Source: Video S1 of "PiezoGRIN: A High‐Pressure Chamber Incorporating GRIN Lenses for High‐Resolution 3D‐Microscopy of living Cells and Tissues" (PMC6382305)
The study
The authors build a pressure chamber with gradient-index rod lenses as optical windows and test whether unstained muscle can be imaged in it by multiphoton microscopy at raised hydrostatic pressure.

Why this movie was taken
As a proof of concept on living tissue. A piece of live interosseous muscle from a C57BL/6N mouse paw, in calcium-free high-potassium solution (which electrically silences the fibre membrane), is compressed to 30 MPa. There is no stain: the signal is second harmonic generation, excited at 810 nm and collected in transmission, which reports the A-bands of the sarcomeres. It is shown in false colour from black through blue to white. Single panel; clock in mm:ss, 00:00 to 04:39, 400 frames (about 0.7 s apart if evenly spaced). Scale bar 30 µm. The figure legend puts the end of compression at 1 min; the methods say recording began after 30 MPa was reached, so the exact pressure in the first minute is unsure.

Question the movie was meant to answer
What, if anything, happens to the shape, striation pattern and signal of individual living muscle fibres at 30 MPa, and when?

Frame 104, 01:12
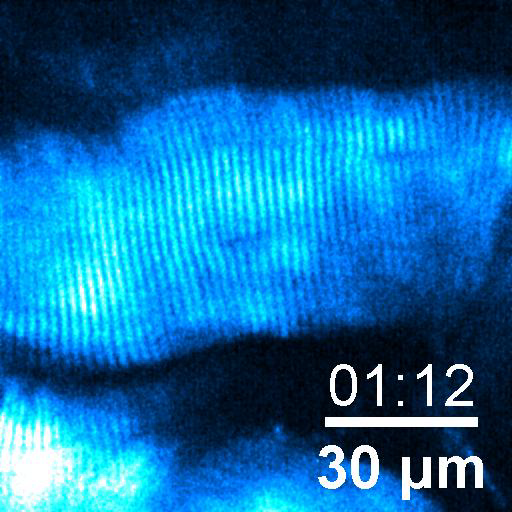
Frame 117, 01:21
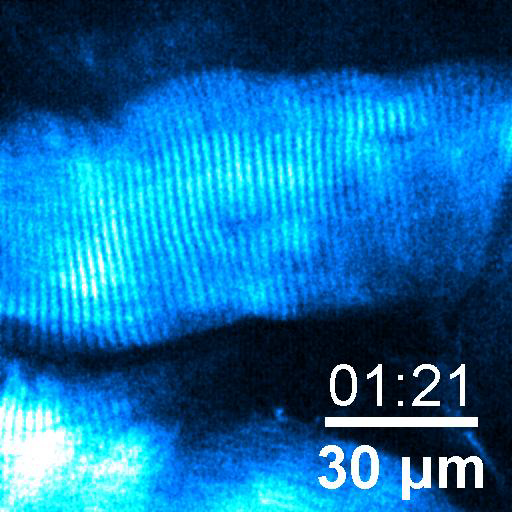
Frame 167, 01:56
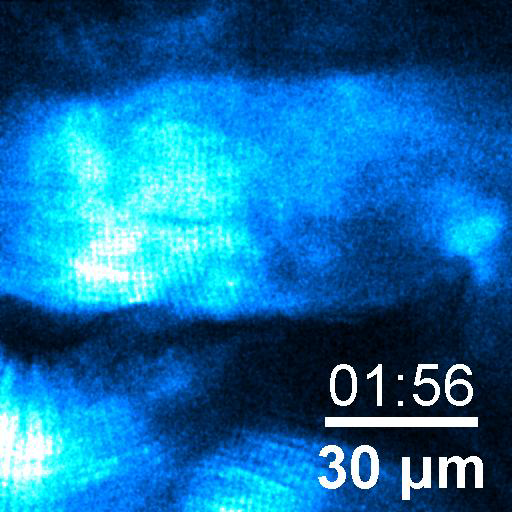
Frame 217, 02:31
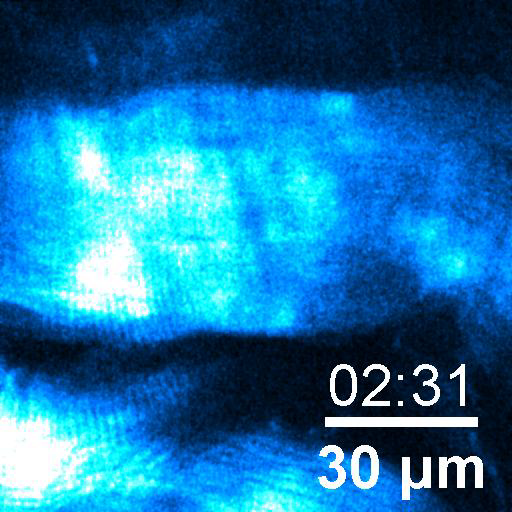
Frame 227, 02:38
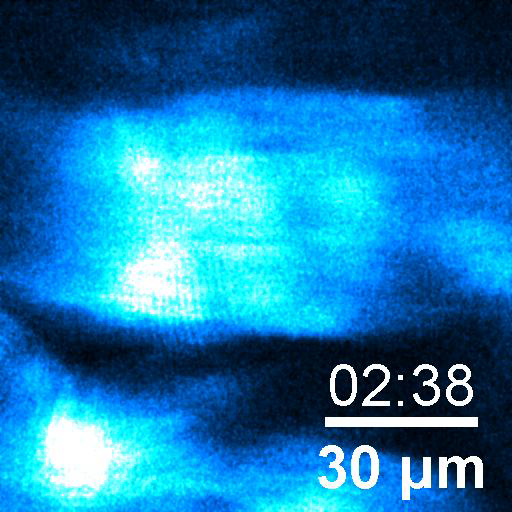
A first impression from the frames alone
The contracture travels along the fibre at only several micrometres per second. Seen: finer bands return first at the end away from the taper, then about 5 s later some 30 µm further along. Old 2 µm bands survive longest on the far flank. Known: propagated calcium waves in striated muscle generally travel much faster, at tens of micrometres per second or more. Inferred: a front this slow suggests local recruitment, such as calcium diffusing against strong uptake, stepwise store failure, ATP depletion or mechanical coupling between sarcomeres. A regenerative wave fits less well.

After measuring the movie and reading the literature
Slow contracture front in one pressurised muscle fibre
In the one muscle fibre that could be scored, brightening and fine, shortened striations appeared in order from one side of the view to the other at about 7 micrometres per second, which probably means it contracted bit by bit rather than all at once.

Three tests the claim needs could not be run: calcium was not imaged, there is no z-stack during the event, and no second fibre could be scored. An independent test that could be run gave a mixed result. All that follows concerns one fibre in one movie.

What is seen has two stages. First, the 2 µm striations fade along nearly the whole fibre within about two seconds (frames 153-156), lasting slightly longer at far upper right. This is not a slow front. Second, from about frame 160 the fibre brightens and fine striations return from left to right. Brightening advances at 6.0-9.5 µm/s in all three strips and 7.5 µm/s in a two-dimensional fit. Bands in the middle strip give 6.75 µm/s. In the upper and lower strips the band timing is too poor to support this.

Does visibility alone move, or shortening? When bands become readable, their spacing is still shrinking toward about 1.55 µm, and this happens later further right. That favours real, staggered shortening. Distances between tracked features also shrink in order along the lower border, 3 of 3 segments. But elsewhere only 3 of 5 segments shorten and two lengthen, at odds with the falling band spacing. Those tracks may follow changing brightness rather than material, or the fibre may tilt. The distal tracked distance grows before it shrinks, yet the sarcomeres still readable there stretch by 4% at most, so stretch ahead of the front is not claimed.

Frame averaging is real. Motion blur could delay band return at the lower border, but predicted blur is mostly weak inside the fibre, and brightening needs no bands. A neighbour keeps its bands and brightness, so the stage did not move; local tilt of this fibre stays open. I put staggered shortening at about 75%.

The cause is untested. Near-simultaneous activation with weak segments shortening late, slow calcium spread, graded leak, energy failure and mechanical handover all remain. Nothing here shows that the speed excludes a regenerative wave.

The paper reports the contracture, its mean shortening and different timing between fibres, not spread within one. Its still at 01:54 shows a bright left half, unremarked, and its plots are averages; Figures 1 and 3 and both supplements add nothing on this. The nearest paper opened is a frog twitch study with ordered contraction at metres per second. Left as new is the slow speed under pressure, not found in ten searches of one archive.

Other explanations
A. Near-simultaneous activation, unequal segments in series, weak ones shortening later. For: old bands lost within about 2 s; distal distance grows first. Against: regular order, r=0.99; little sarcomere stretch seen. As driver about 30%; shortening would still be staggered.

B. Frame averaging plus motion blur. For: averaging is real. At the lower border the predicted band contrast falls to 0.2-0.5 and recovers at x=330 near frame 170, so blur can delay band return there. Against: interior features predict 0.8-1.0 in most cases (tracks may underestimate speed), and brightening does not need bands. As whole account about 8%.

C. Local tilt or focus re-entry of this fibre. For: one plane; the left rises about 20 px; the right flank dims before brightening; feature tracks disagree. Against: a neighbour keeps its 8.4 px bands and near-constant intensity, so the stage did not move; the period change to about 1.55 µm is a real end state. A refocus dip at frame 187 hits x=170-300 together, but an earlier one at 181 affects mainly the left. About 17%.

D. Drag by a neighbouring fibre: neighbours move only a few px. About 5%.

E. Regenerative calcium wave, slowed: not excluded; about 15% as driver. A and E are drivers within or beside the main reading, so figures do not sum to 100.

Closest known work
Nearest opened: PMC12143780. Twitching frog muscle: local contraction stretches the fibre ahead, then a contraction wave follows. Same: spatially ordered shortening along a fibre. Differs: action-potential driven, metres per second. Left as new: a slow order, about 7 µm/s, in one electrically silenced, pressurised mouse fibre.

PMC6382305 (opened; source): the same event, averaged; no front or speed.
PMC10003533 (passages): pressure effects on muscle force and early calcium release; no spatial contracture in the passages read.
PMC2571965 (passages): skinned fibres with local differences in RyR1 sensitivity; cites halothane-induced calcium waves, no speed found.
PMC6755340 (passages): caffeine contracture in leaky-RyR1 fibres; no travelling shortening in the passages read.
PMC6189036 (listing only): sarcomere-length dispersion in live mouse muscle by SHG.

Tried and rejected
Dropped on re-check: 'the uncontracted part is stretched first' as a finding, because band periods do not bear it out; and 'four independent readouts agree', because feature tracks away from the lower border disagree. First Gabor run printed nothing, replaced by a check. Dense optical flow underestimates motion at low contrast. A threshold tracker of the cleft and bright spot jumped between structures; replaced by template tracking, which drifts at most 1.7-2.9 px in a quiet period. The middle lower-border segment shortens only 3-13 px depending on settings, and its timing is the weakest. The lower-left neighbour was unusable as focus reference (unstable band peak). Later contractures (frames 221-300) come with large shifts and focus changes and could not be scored.

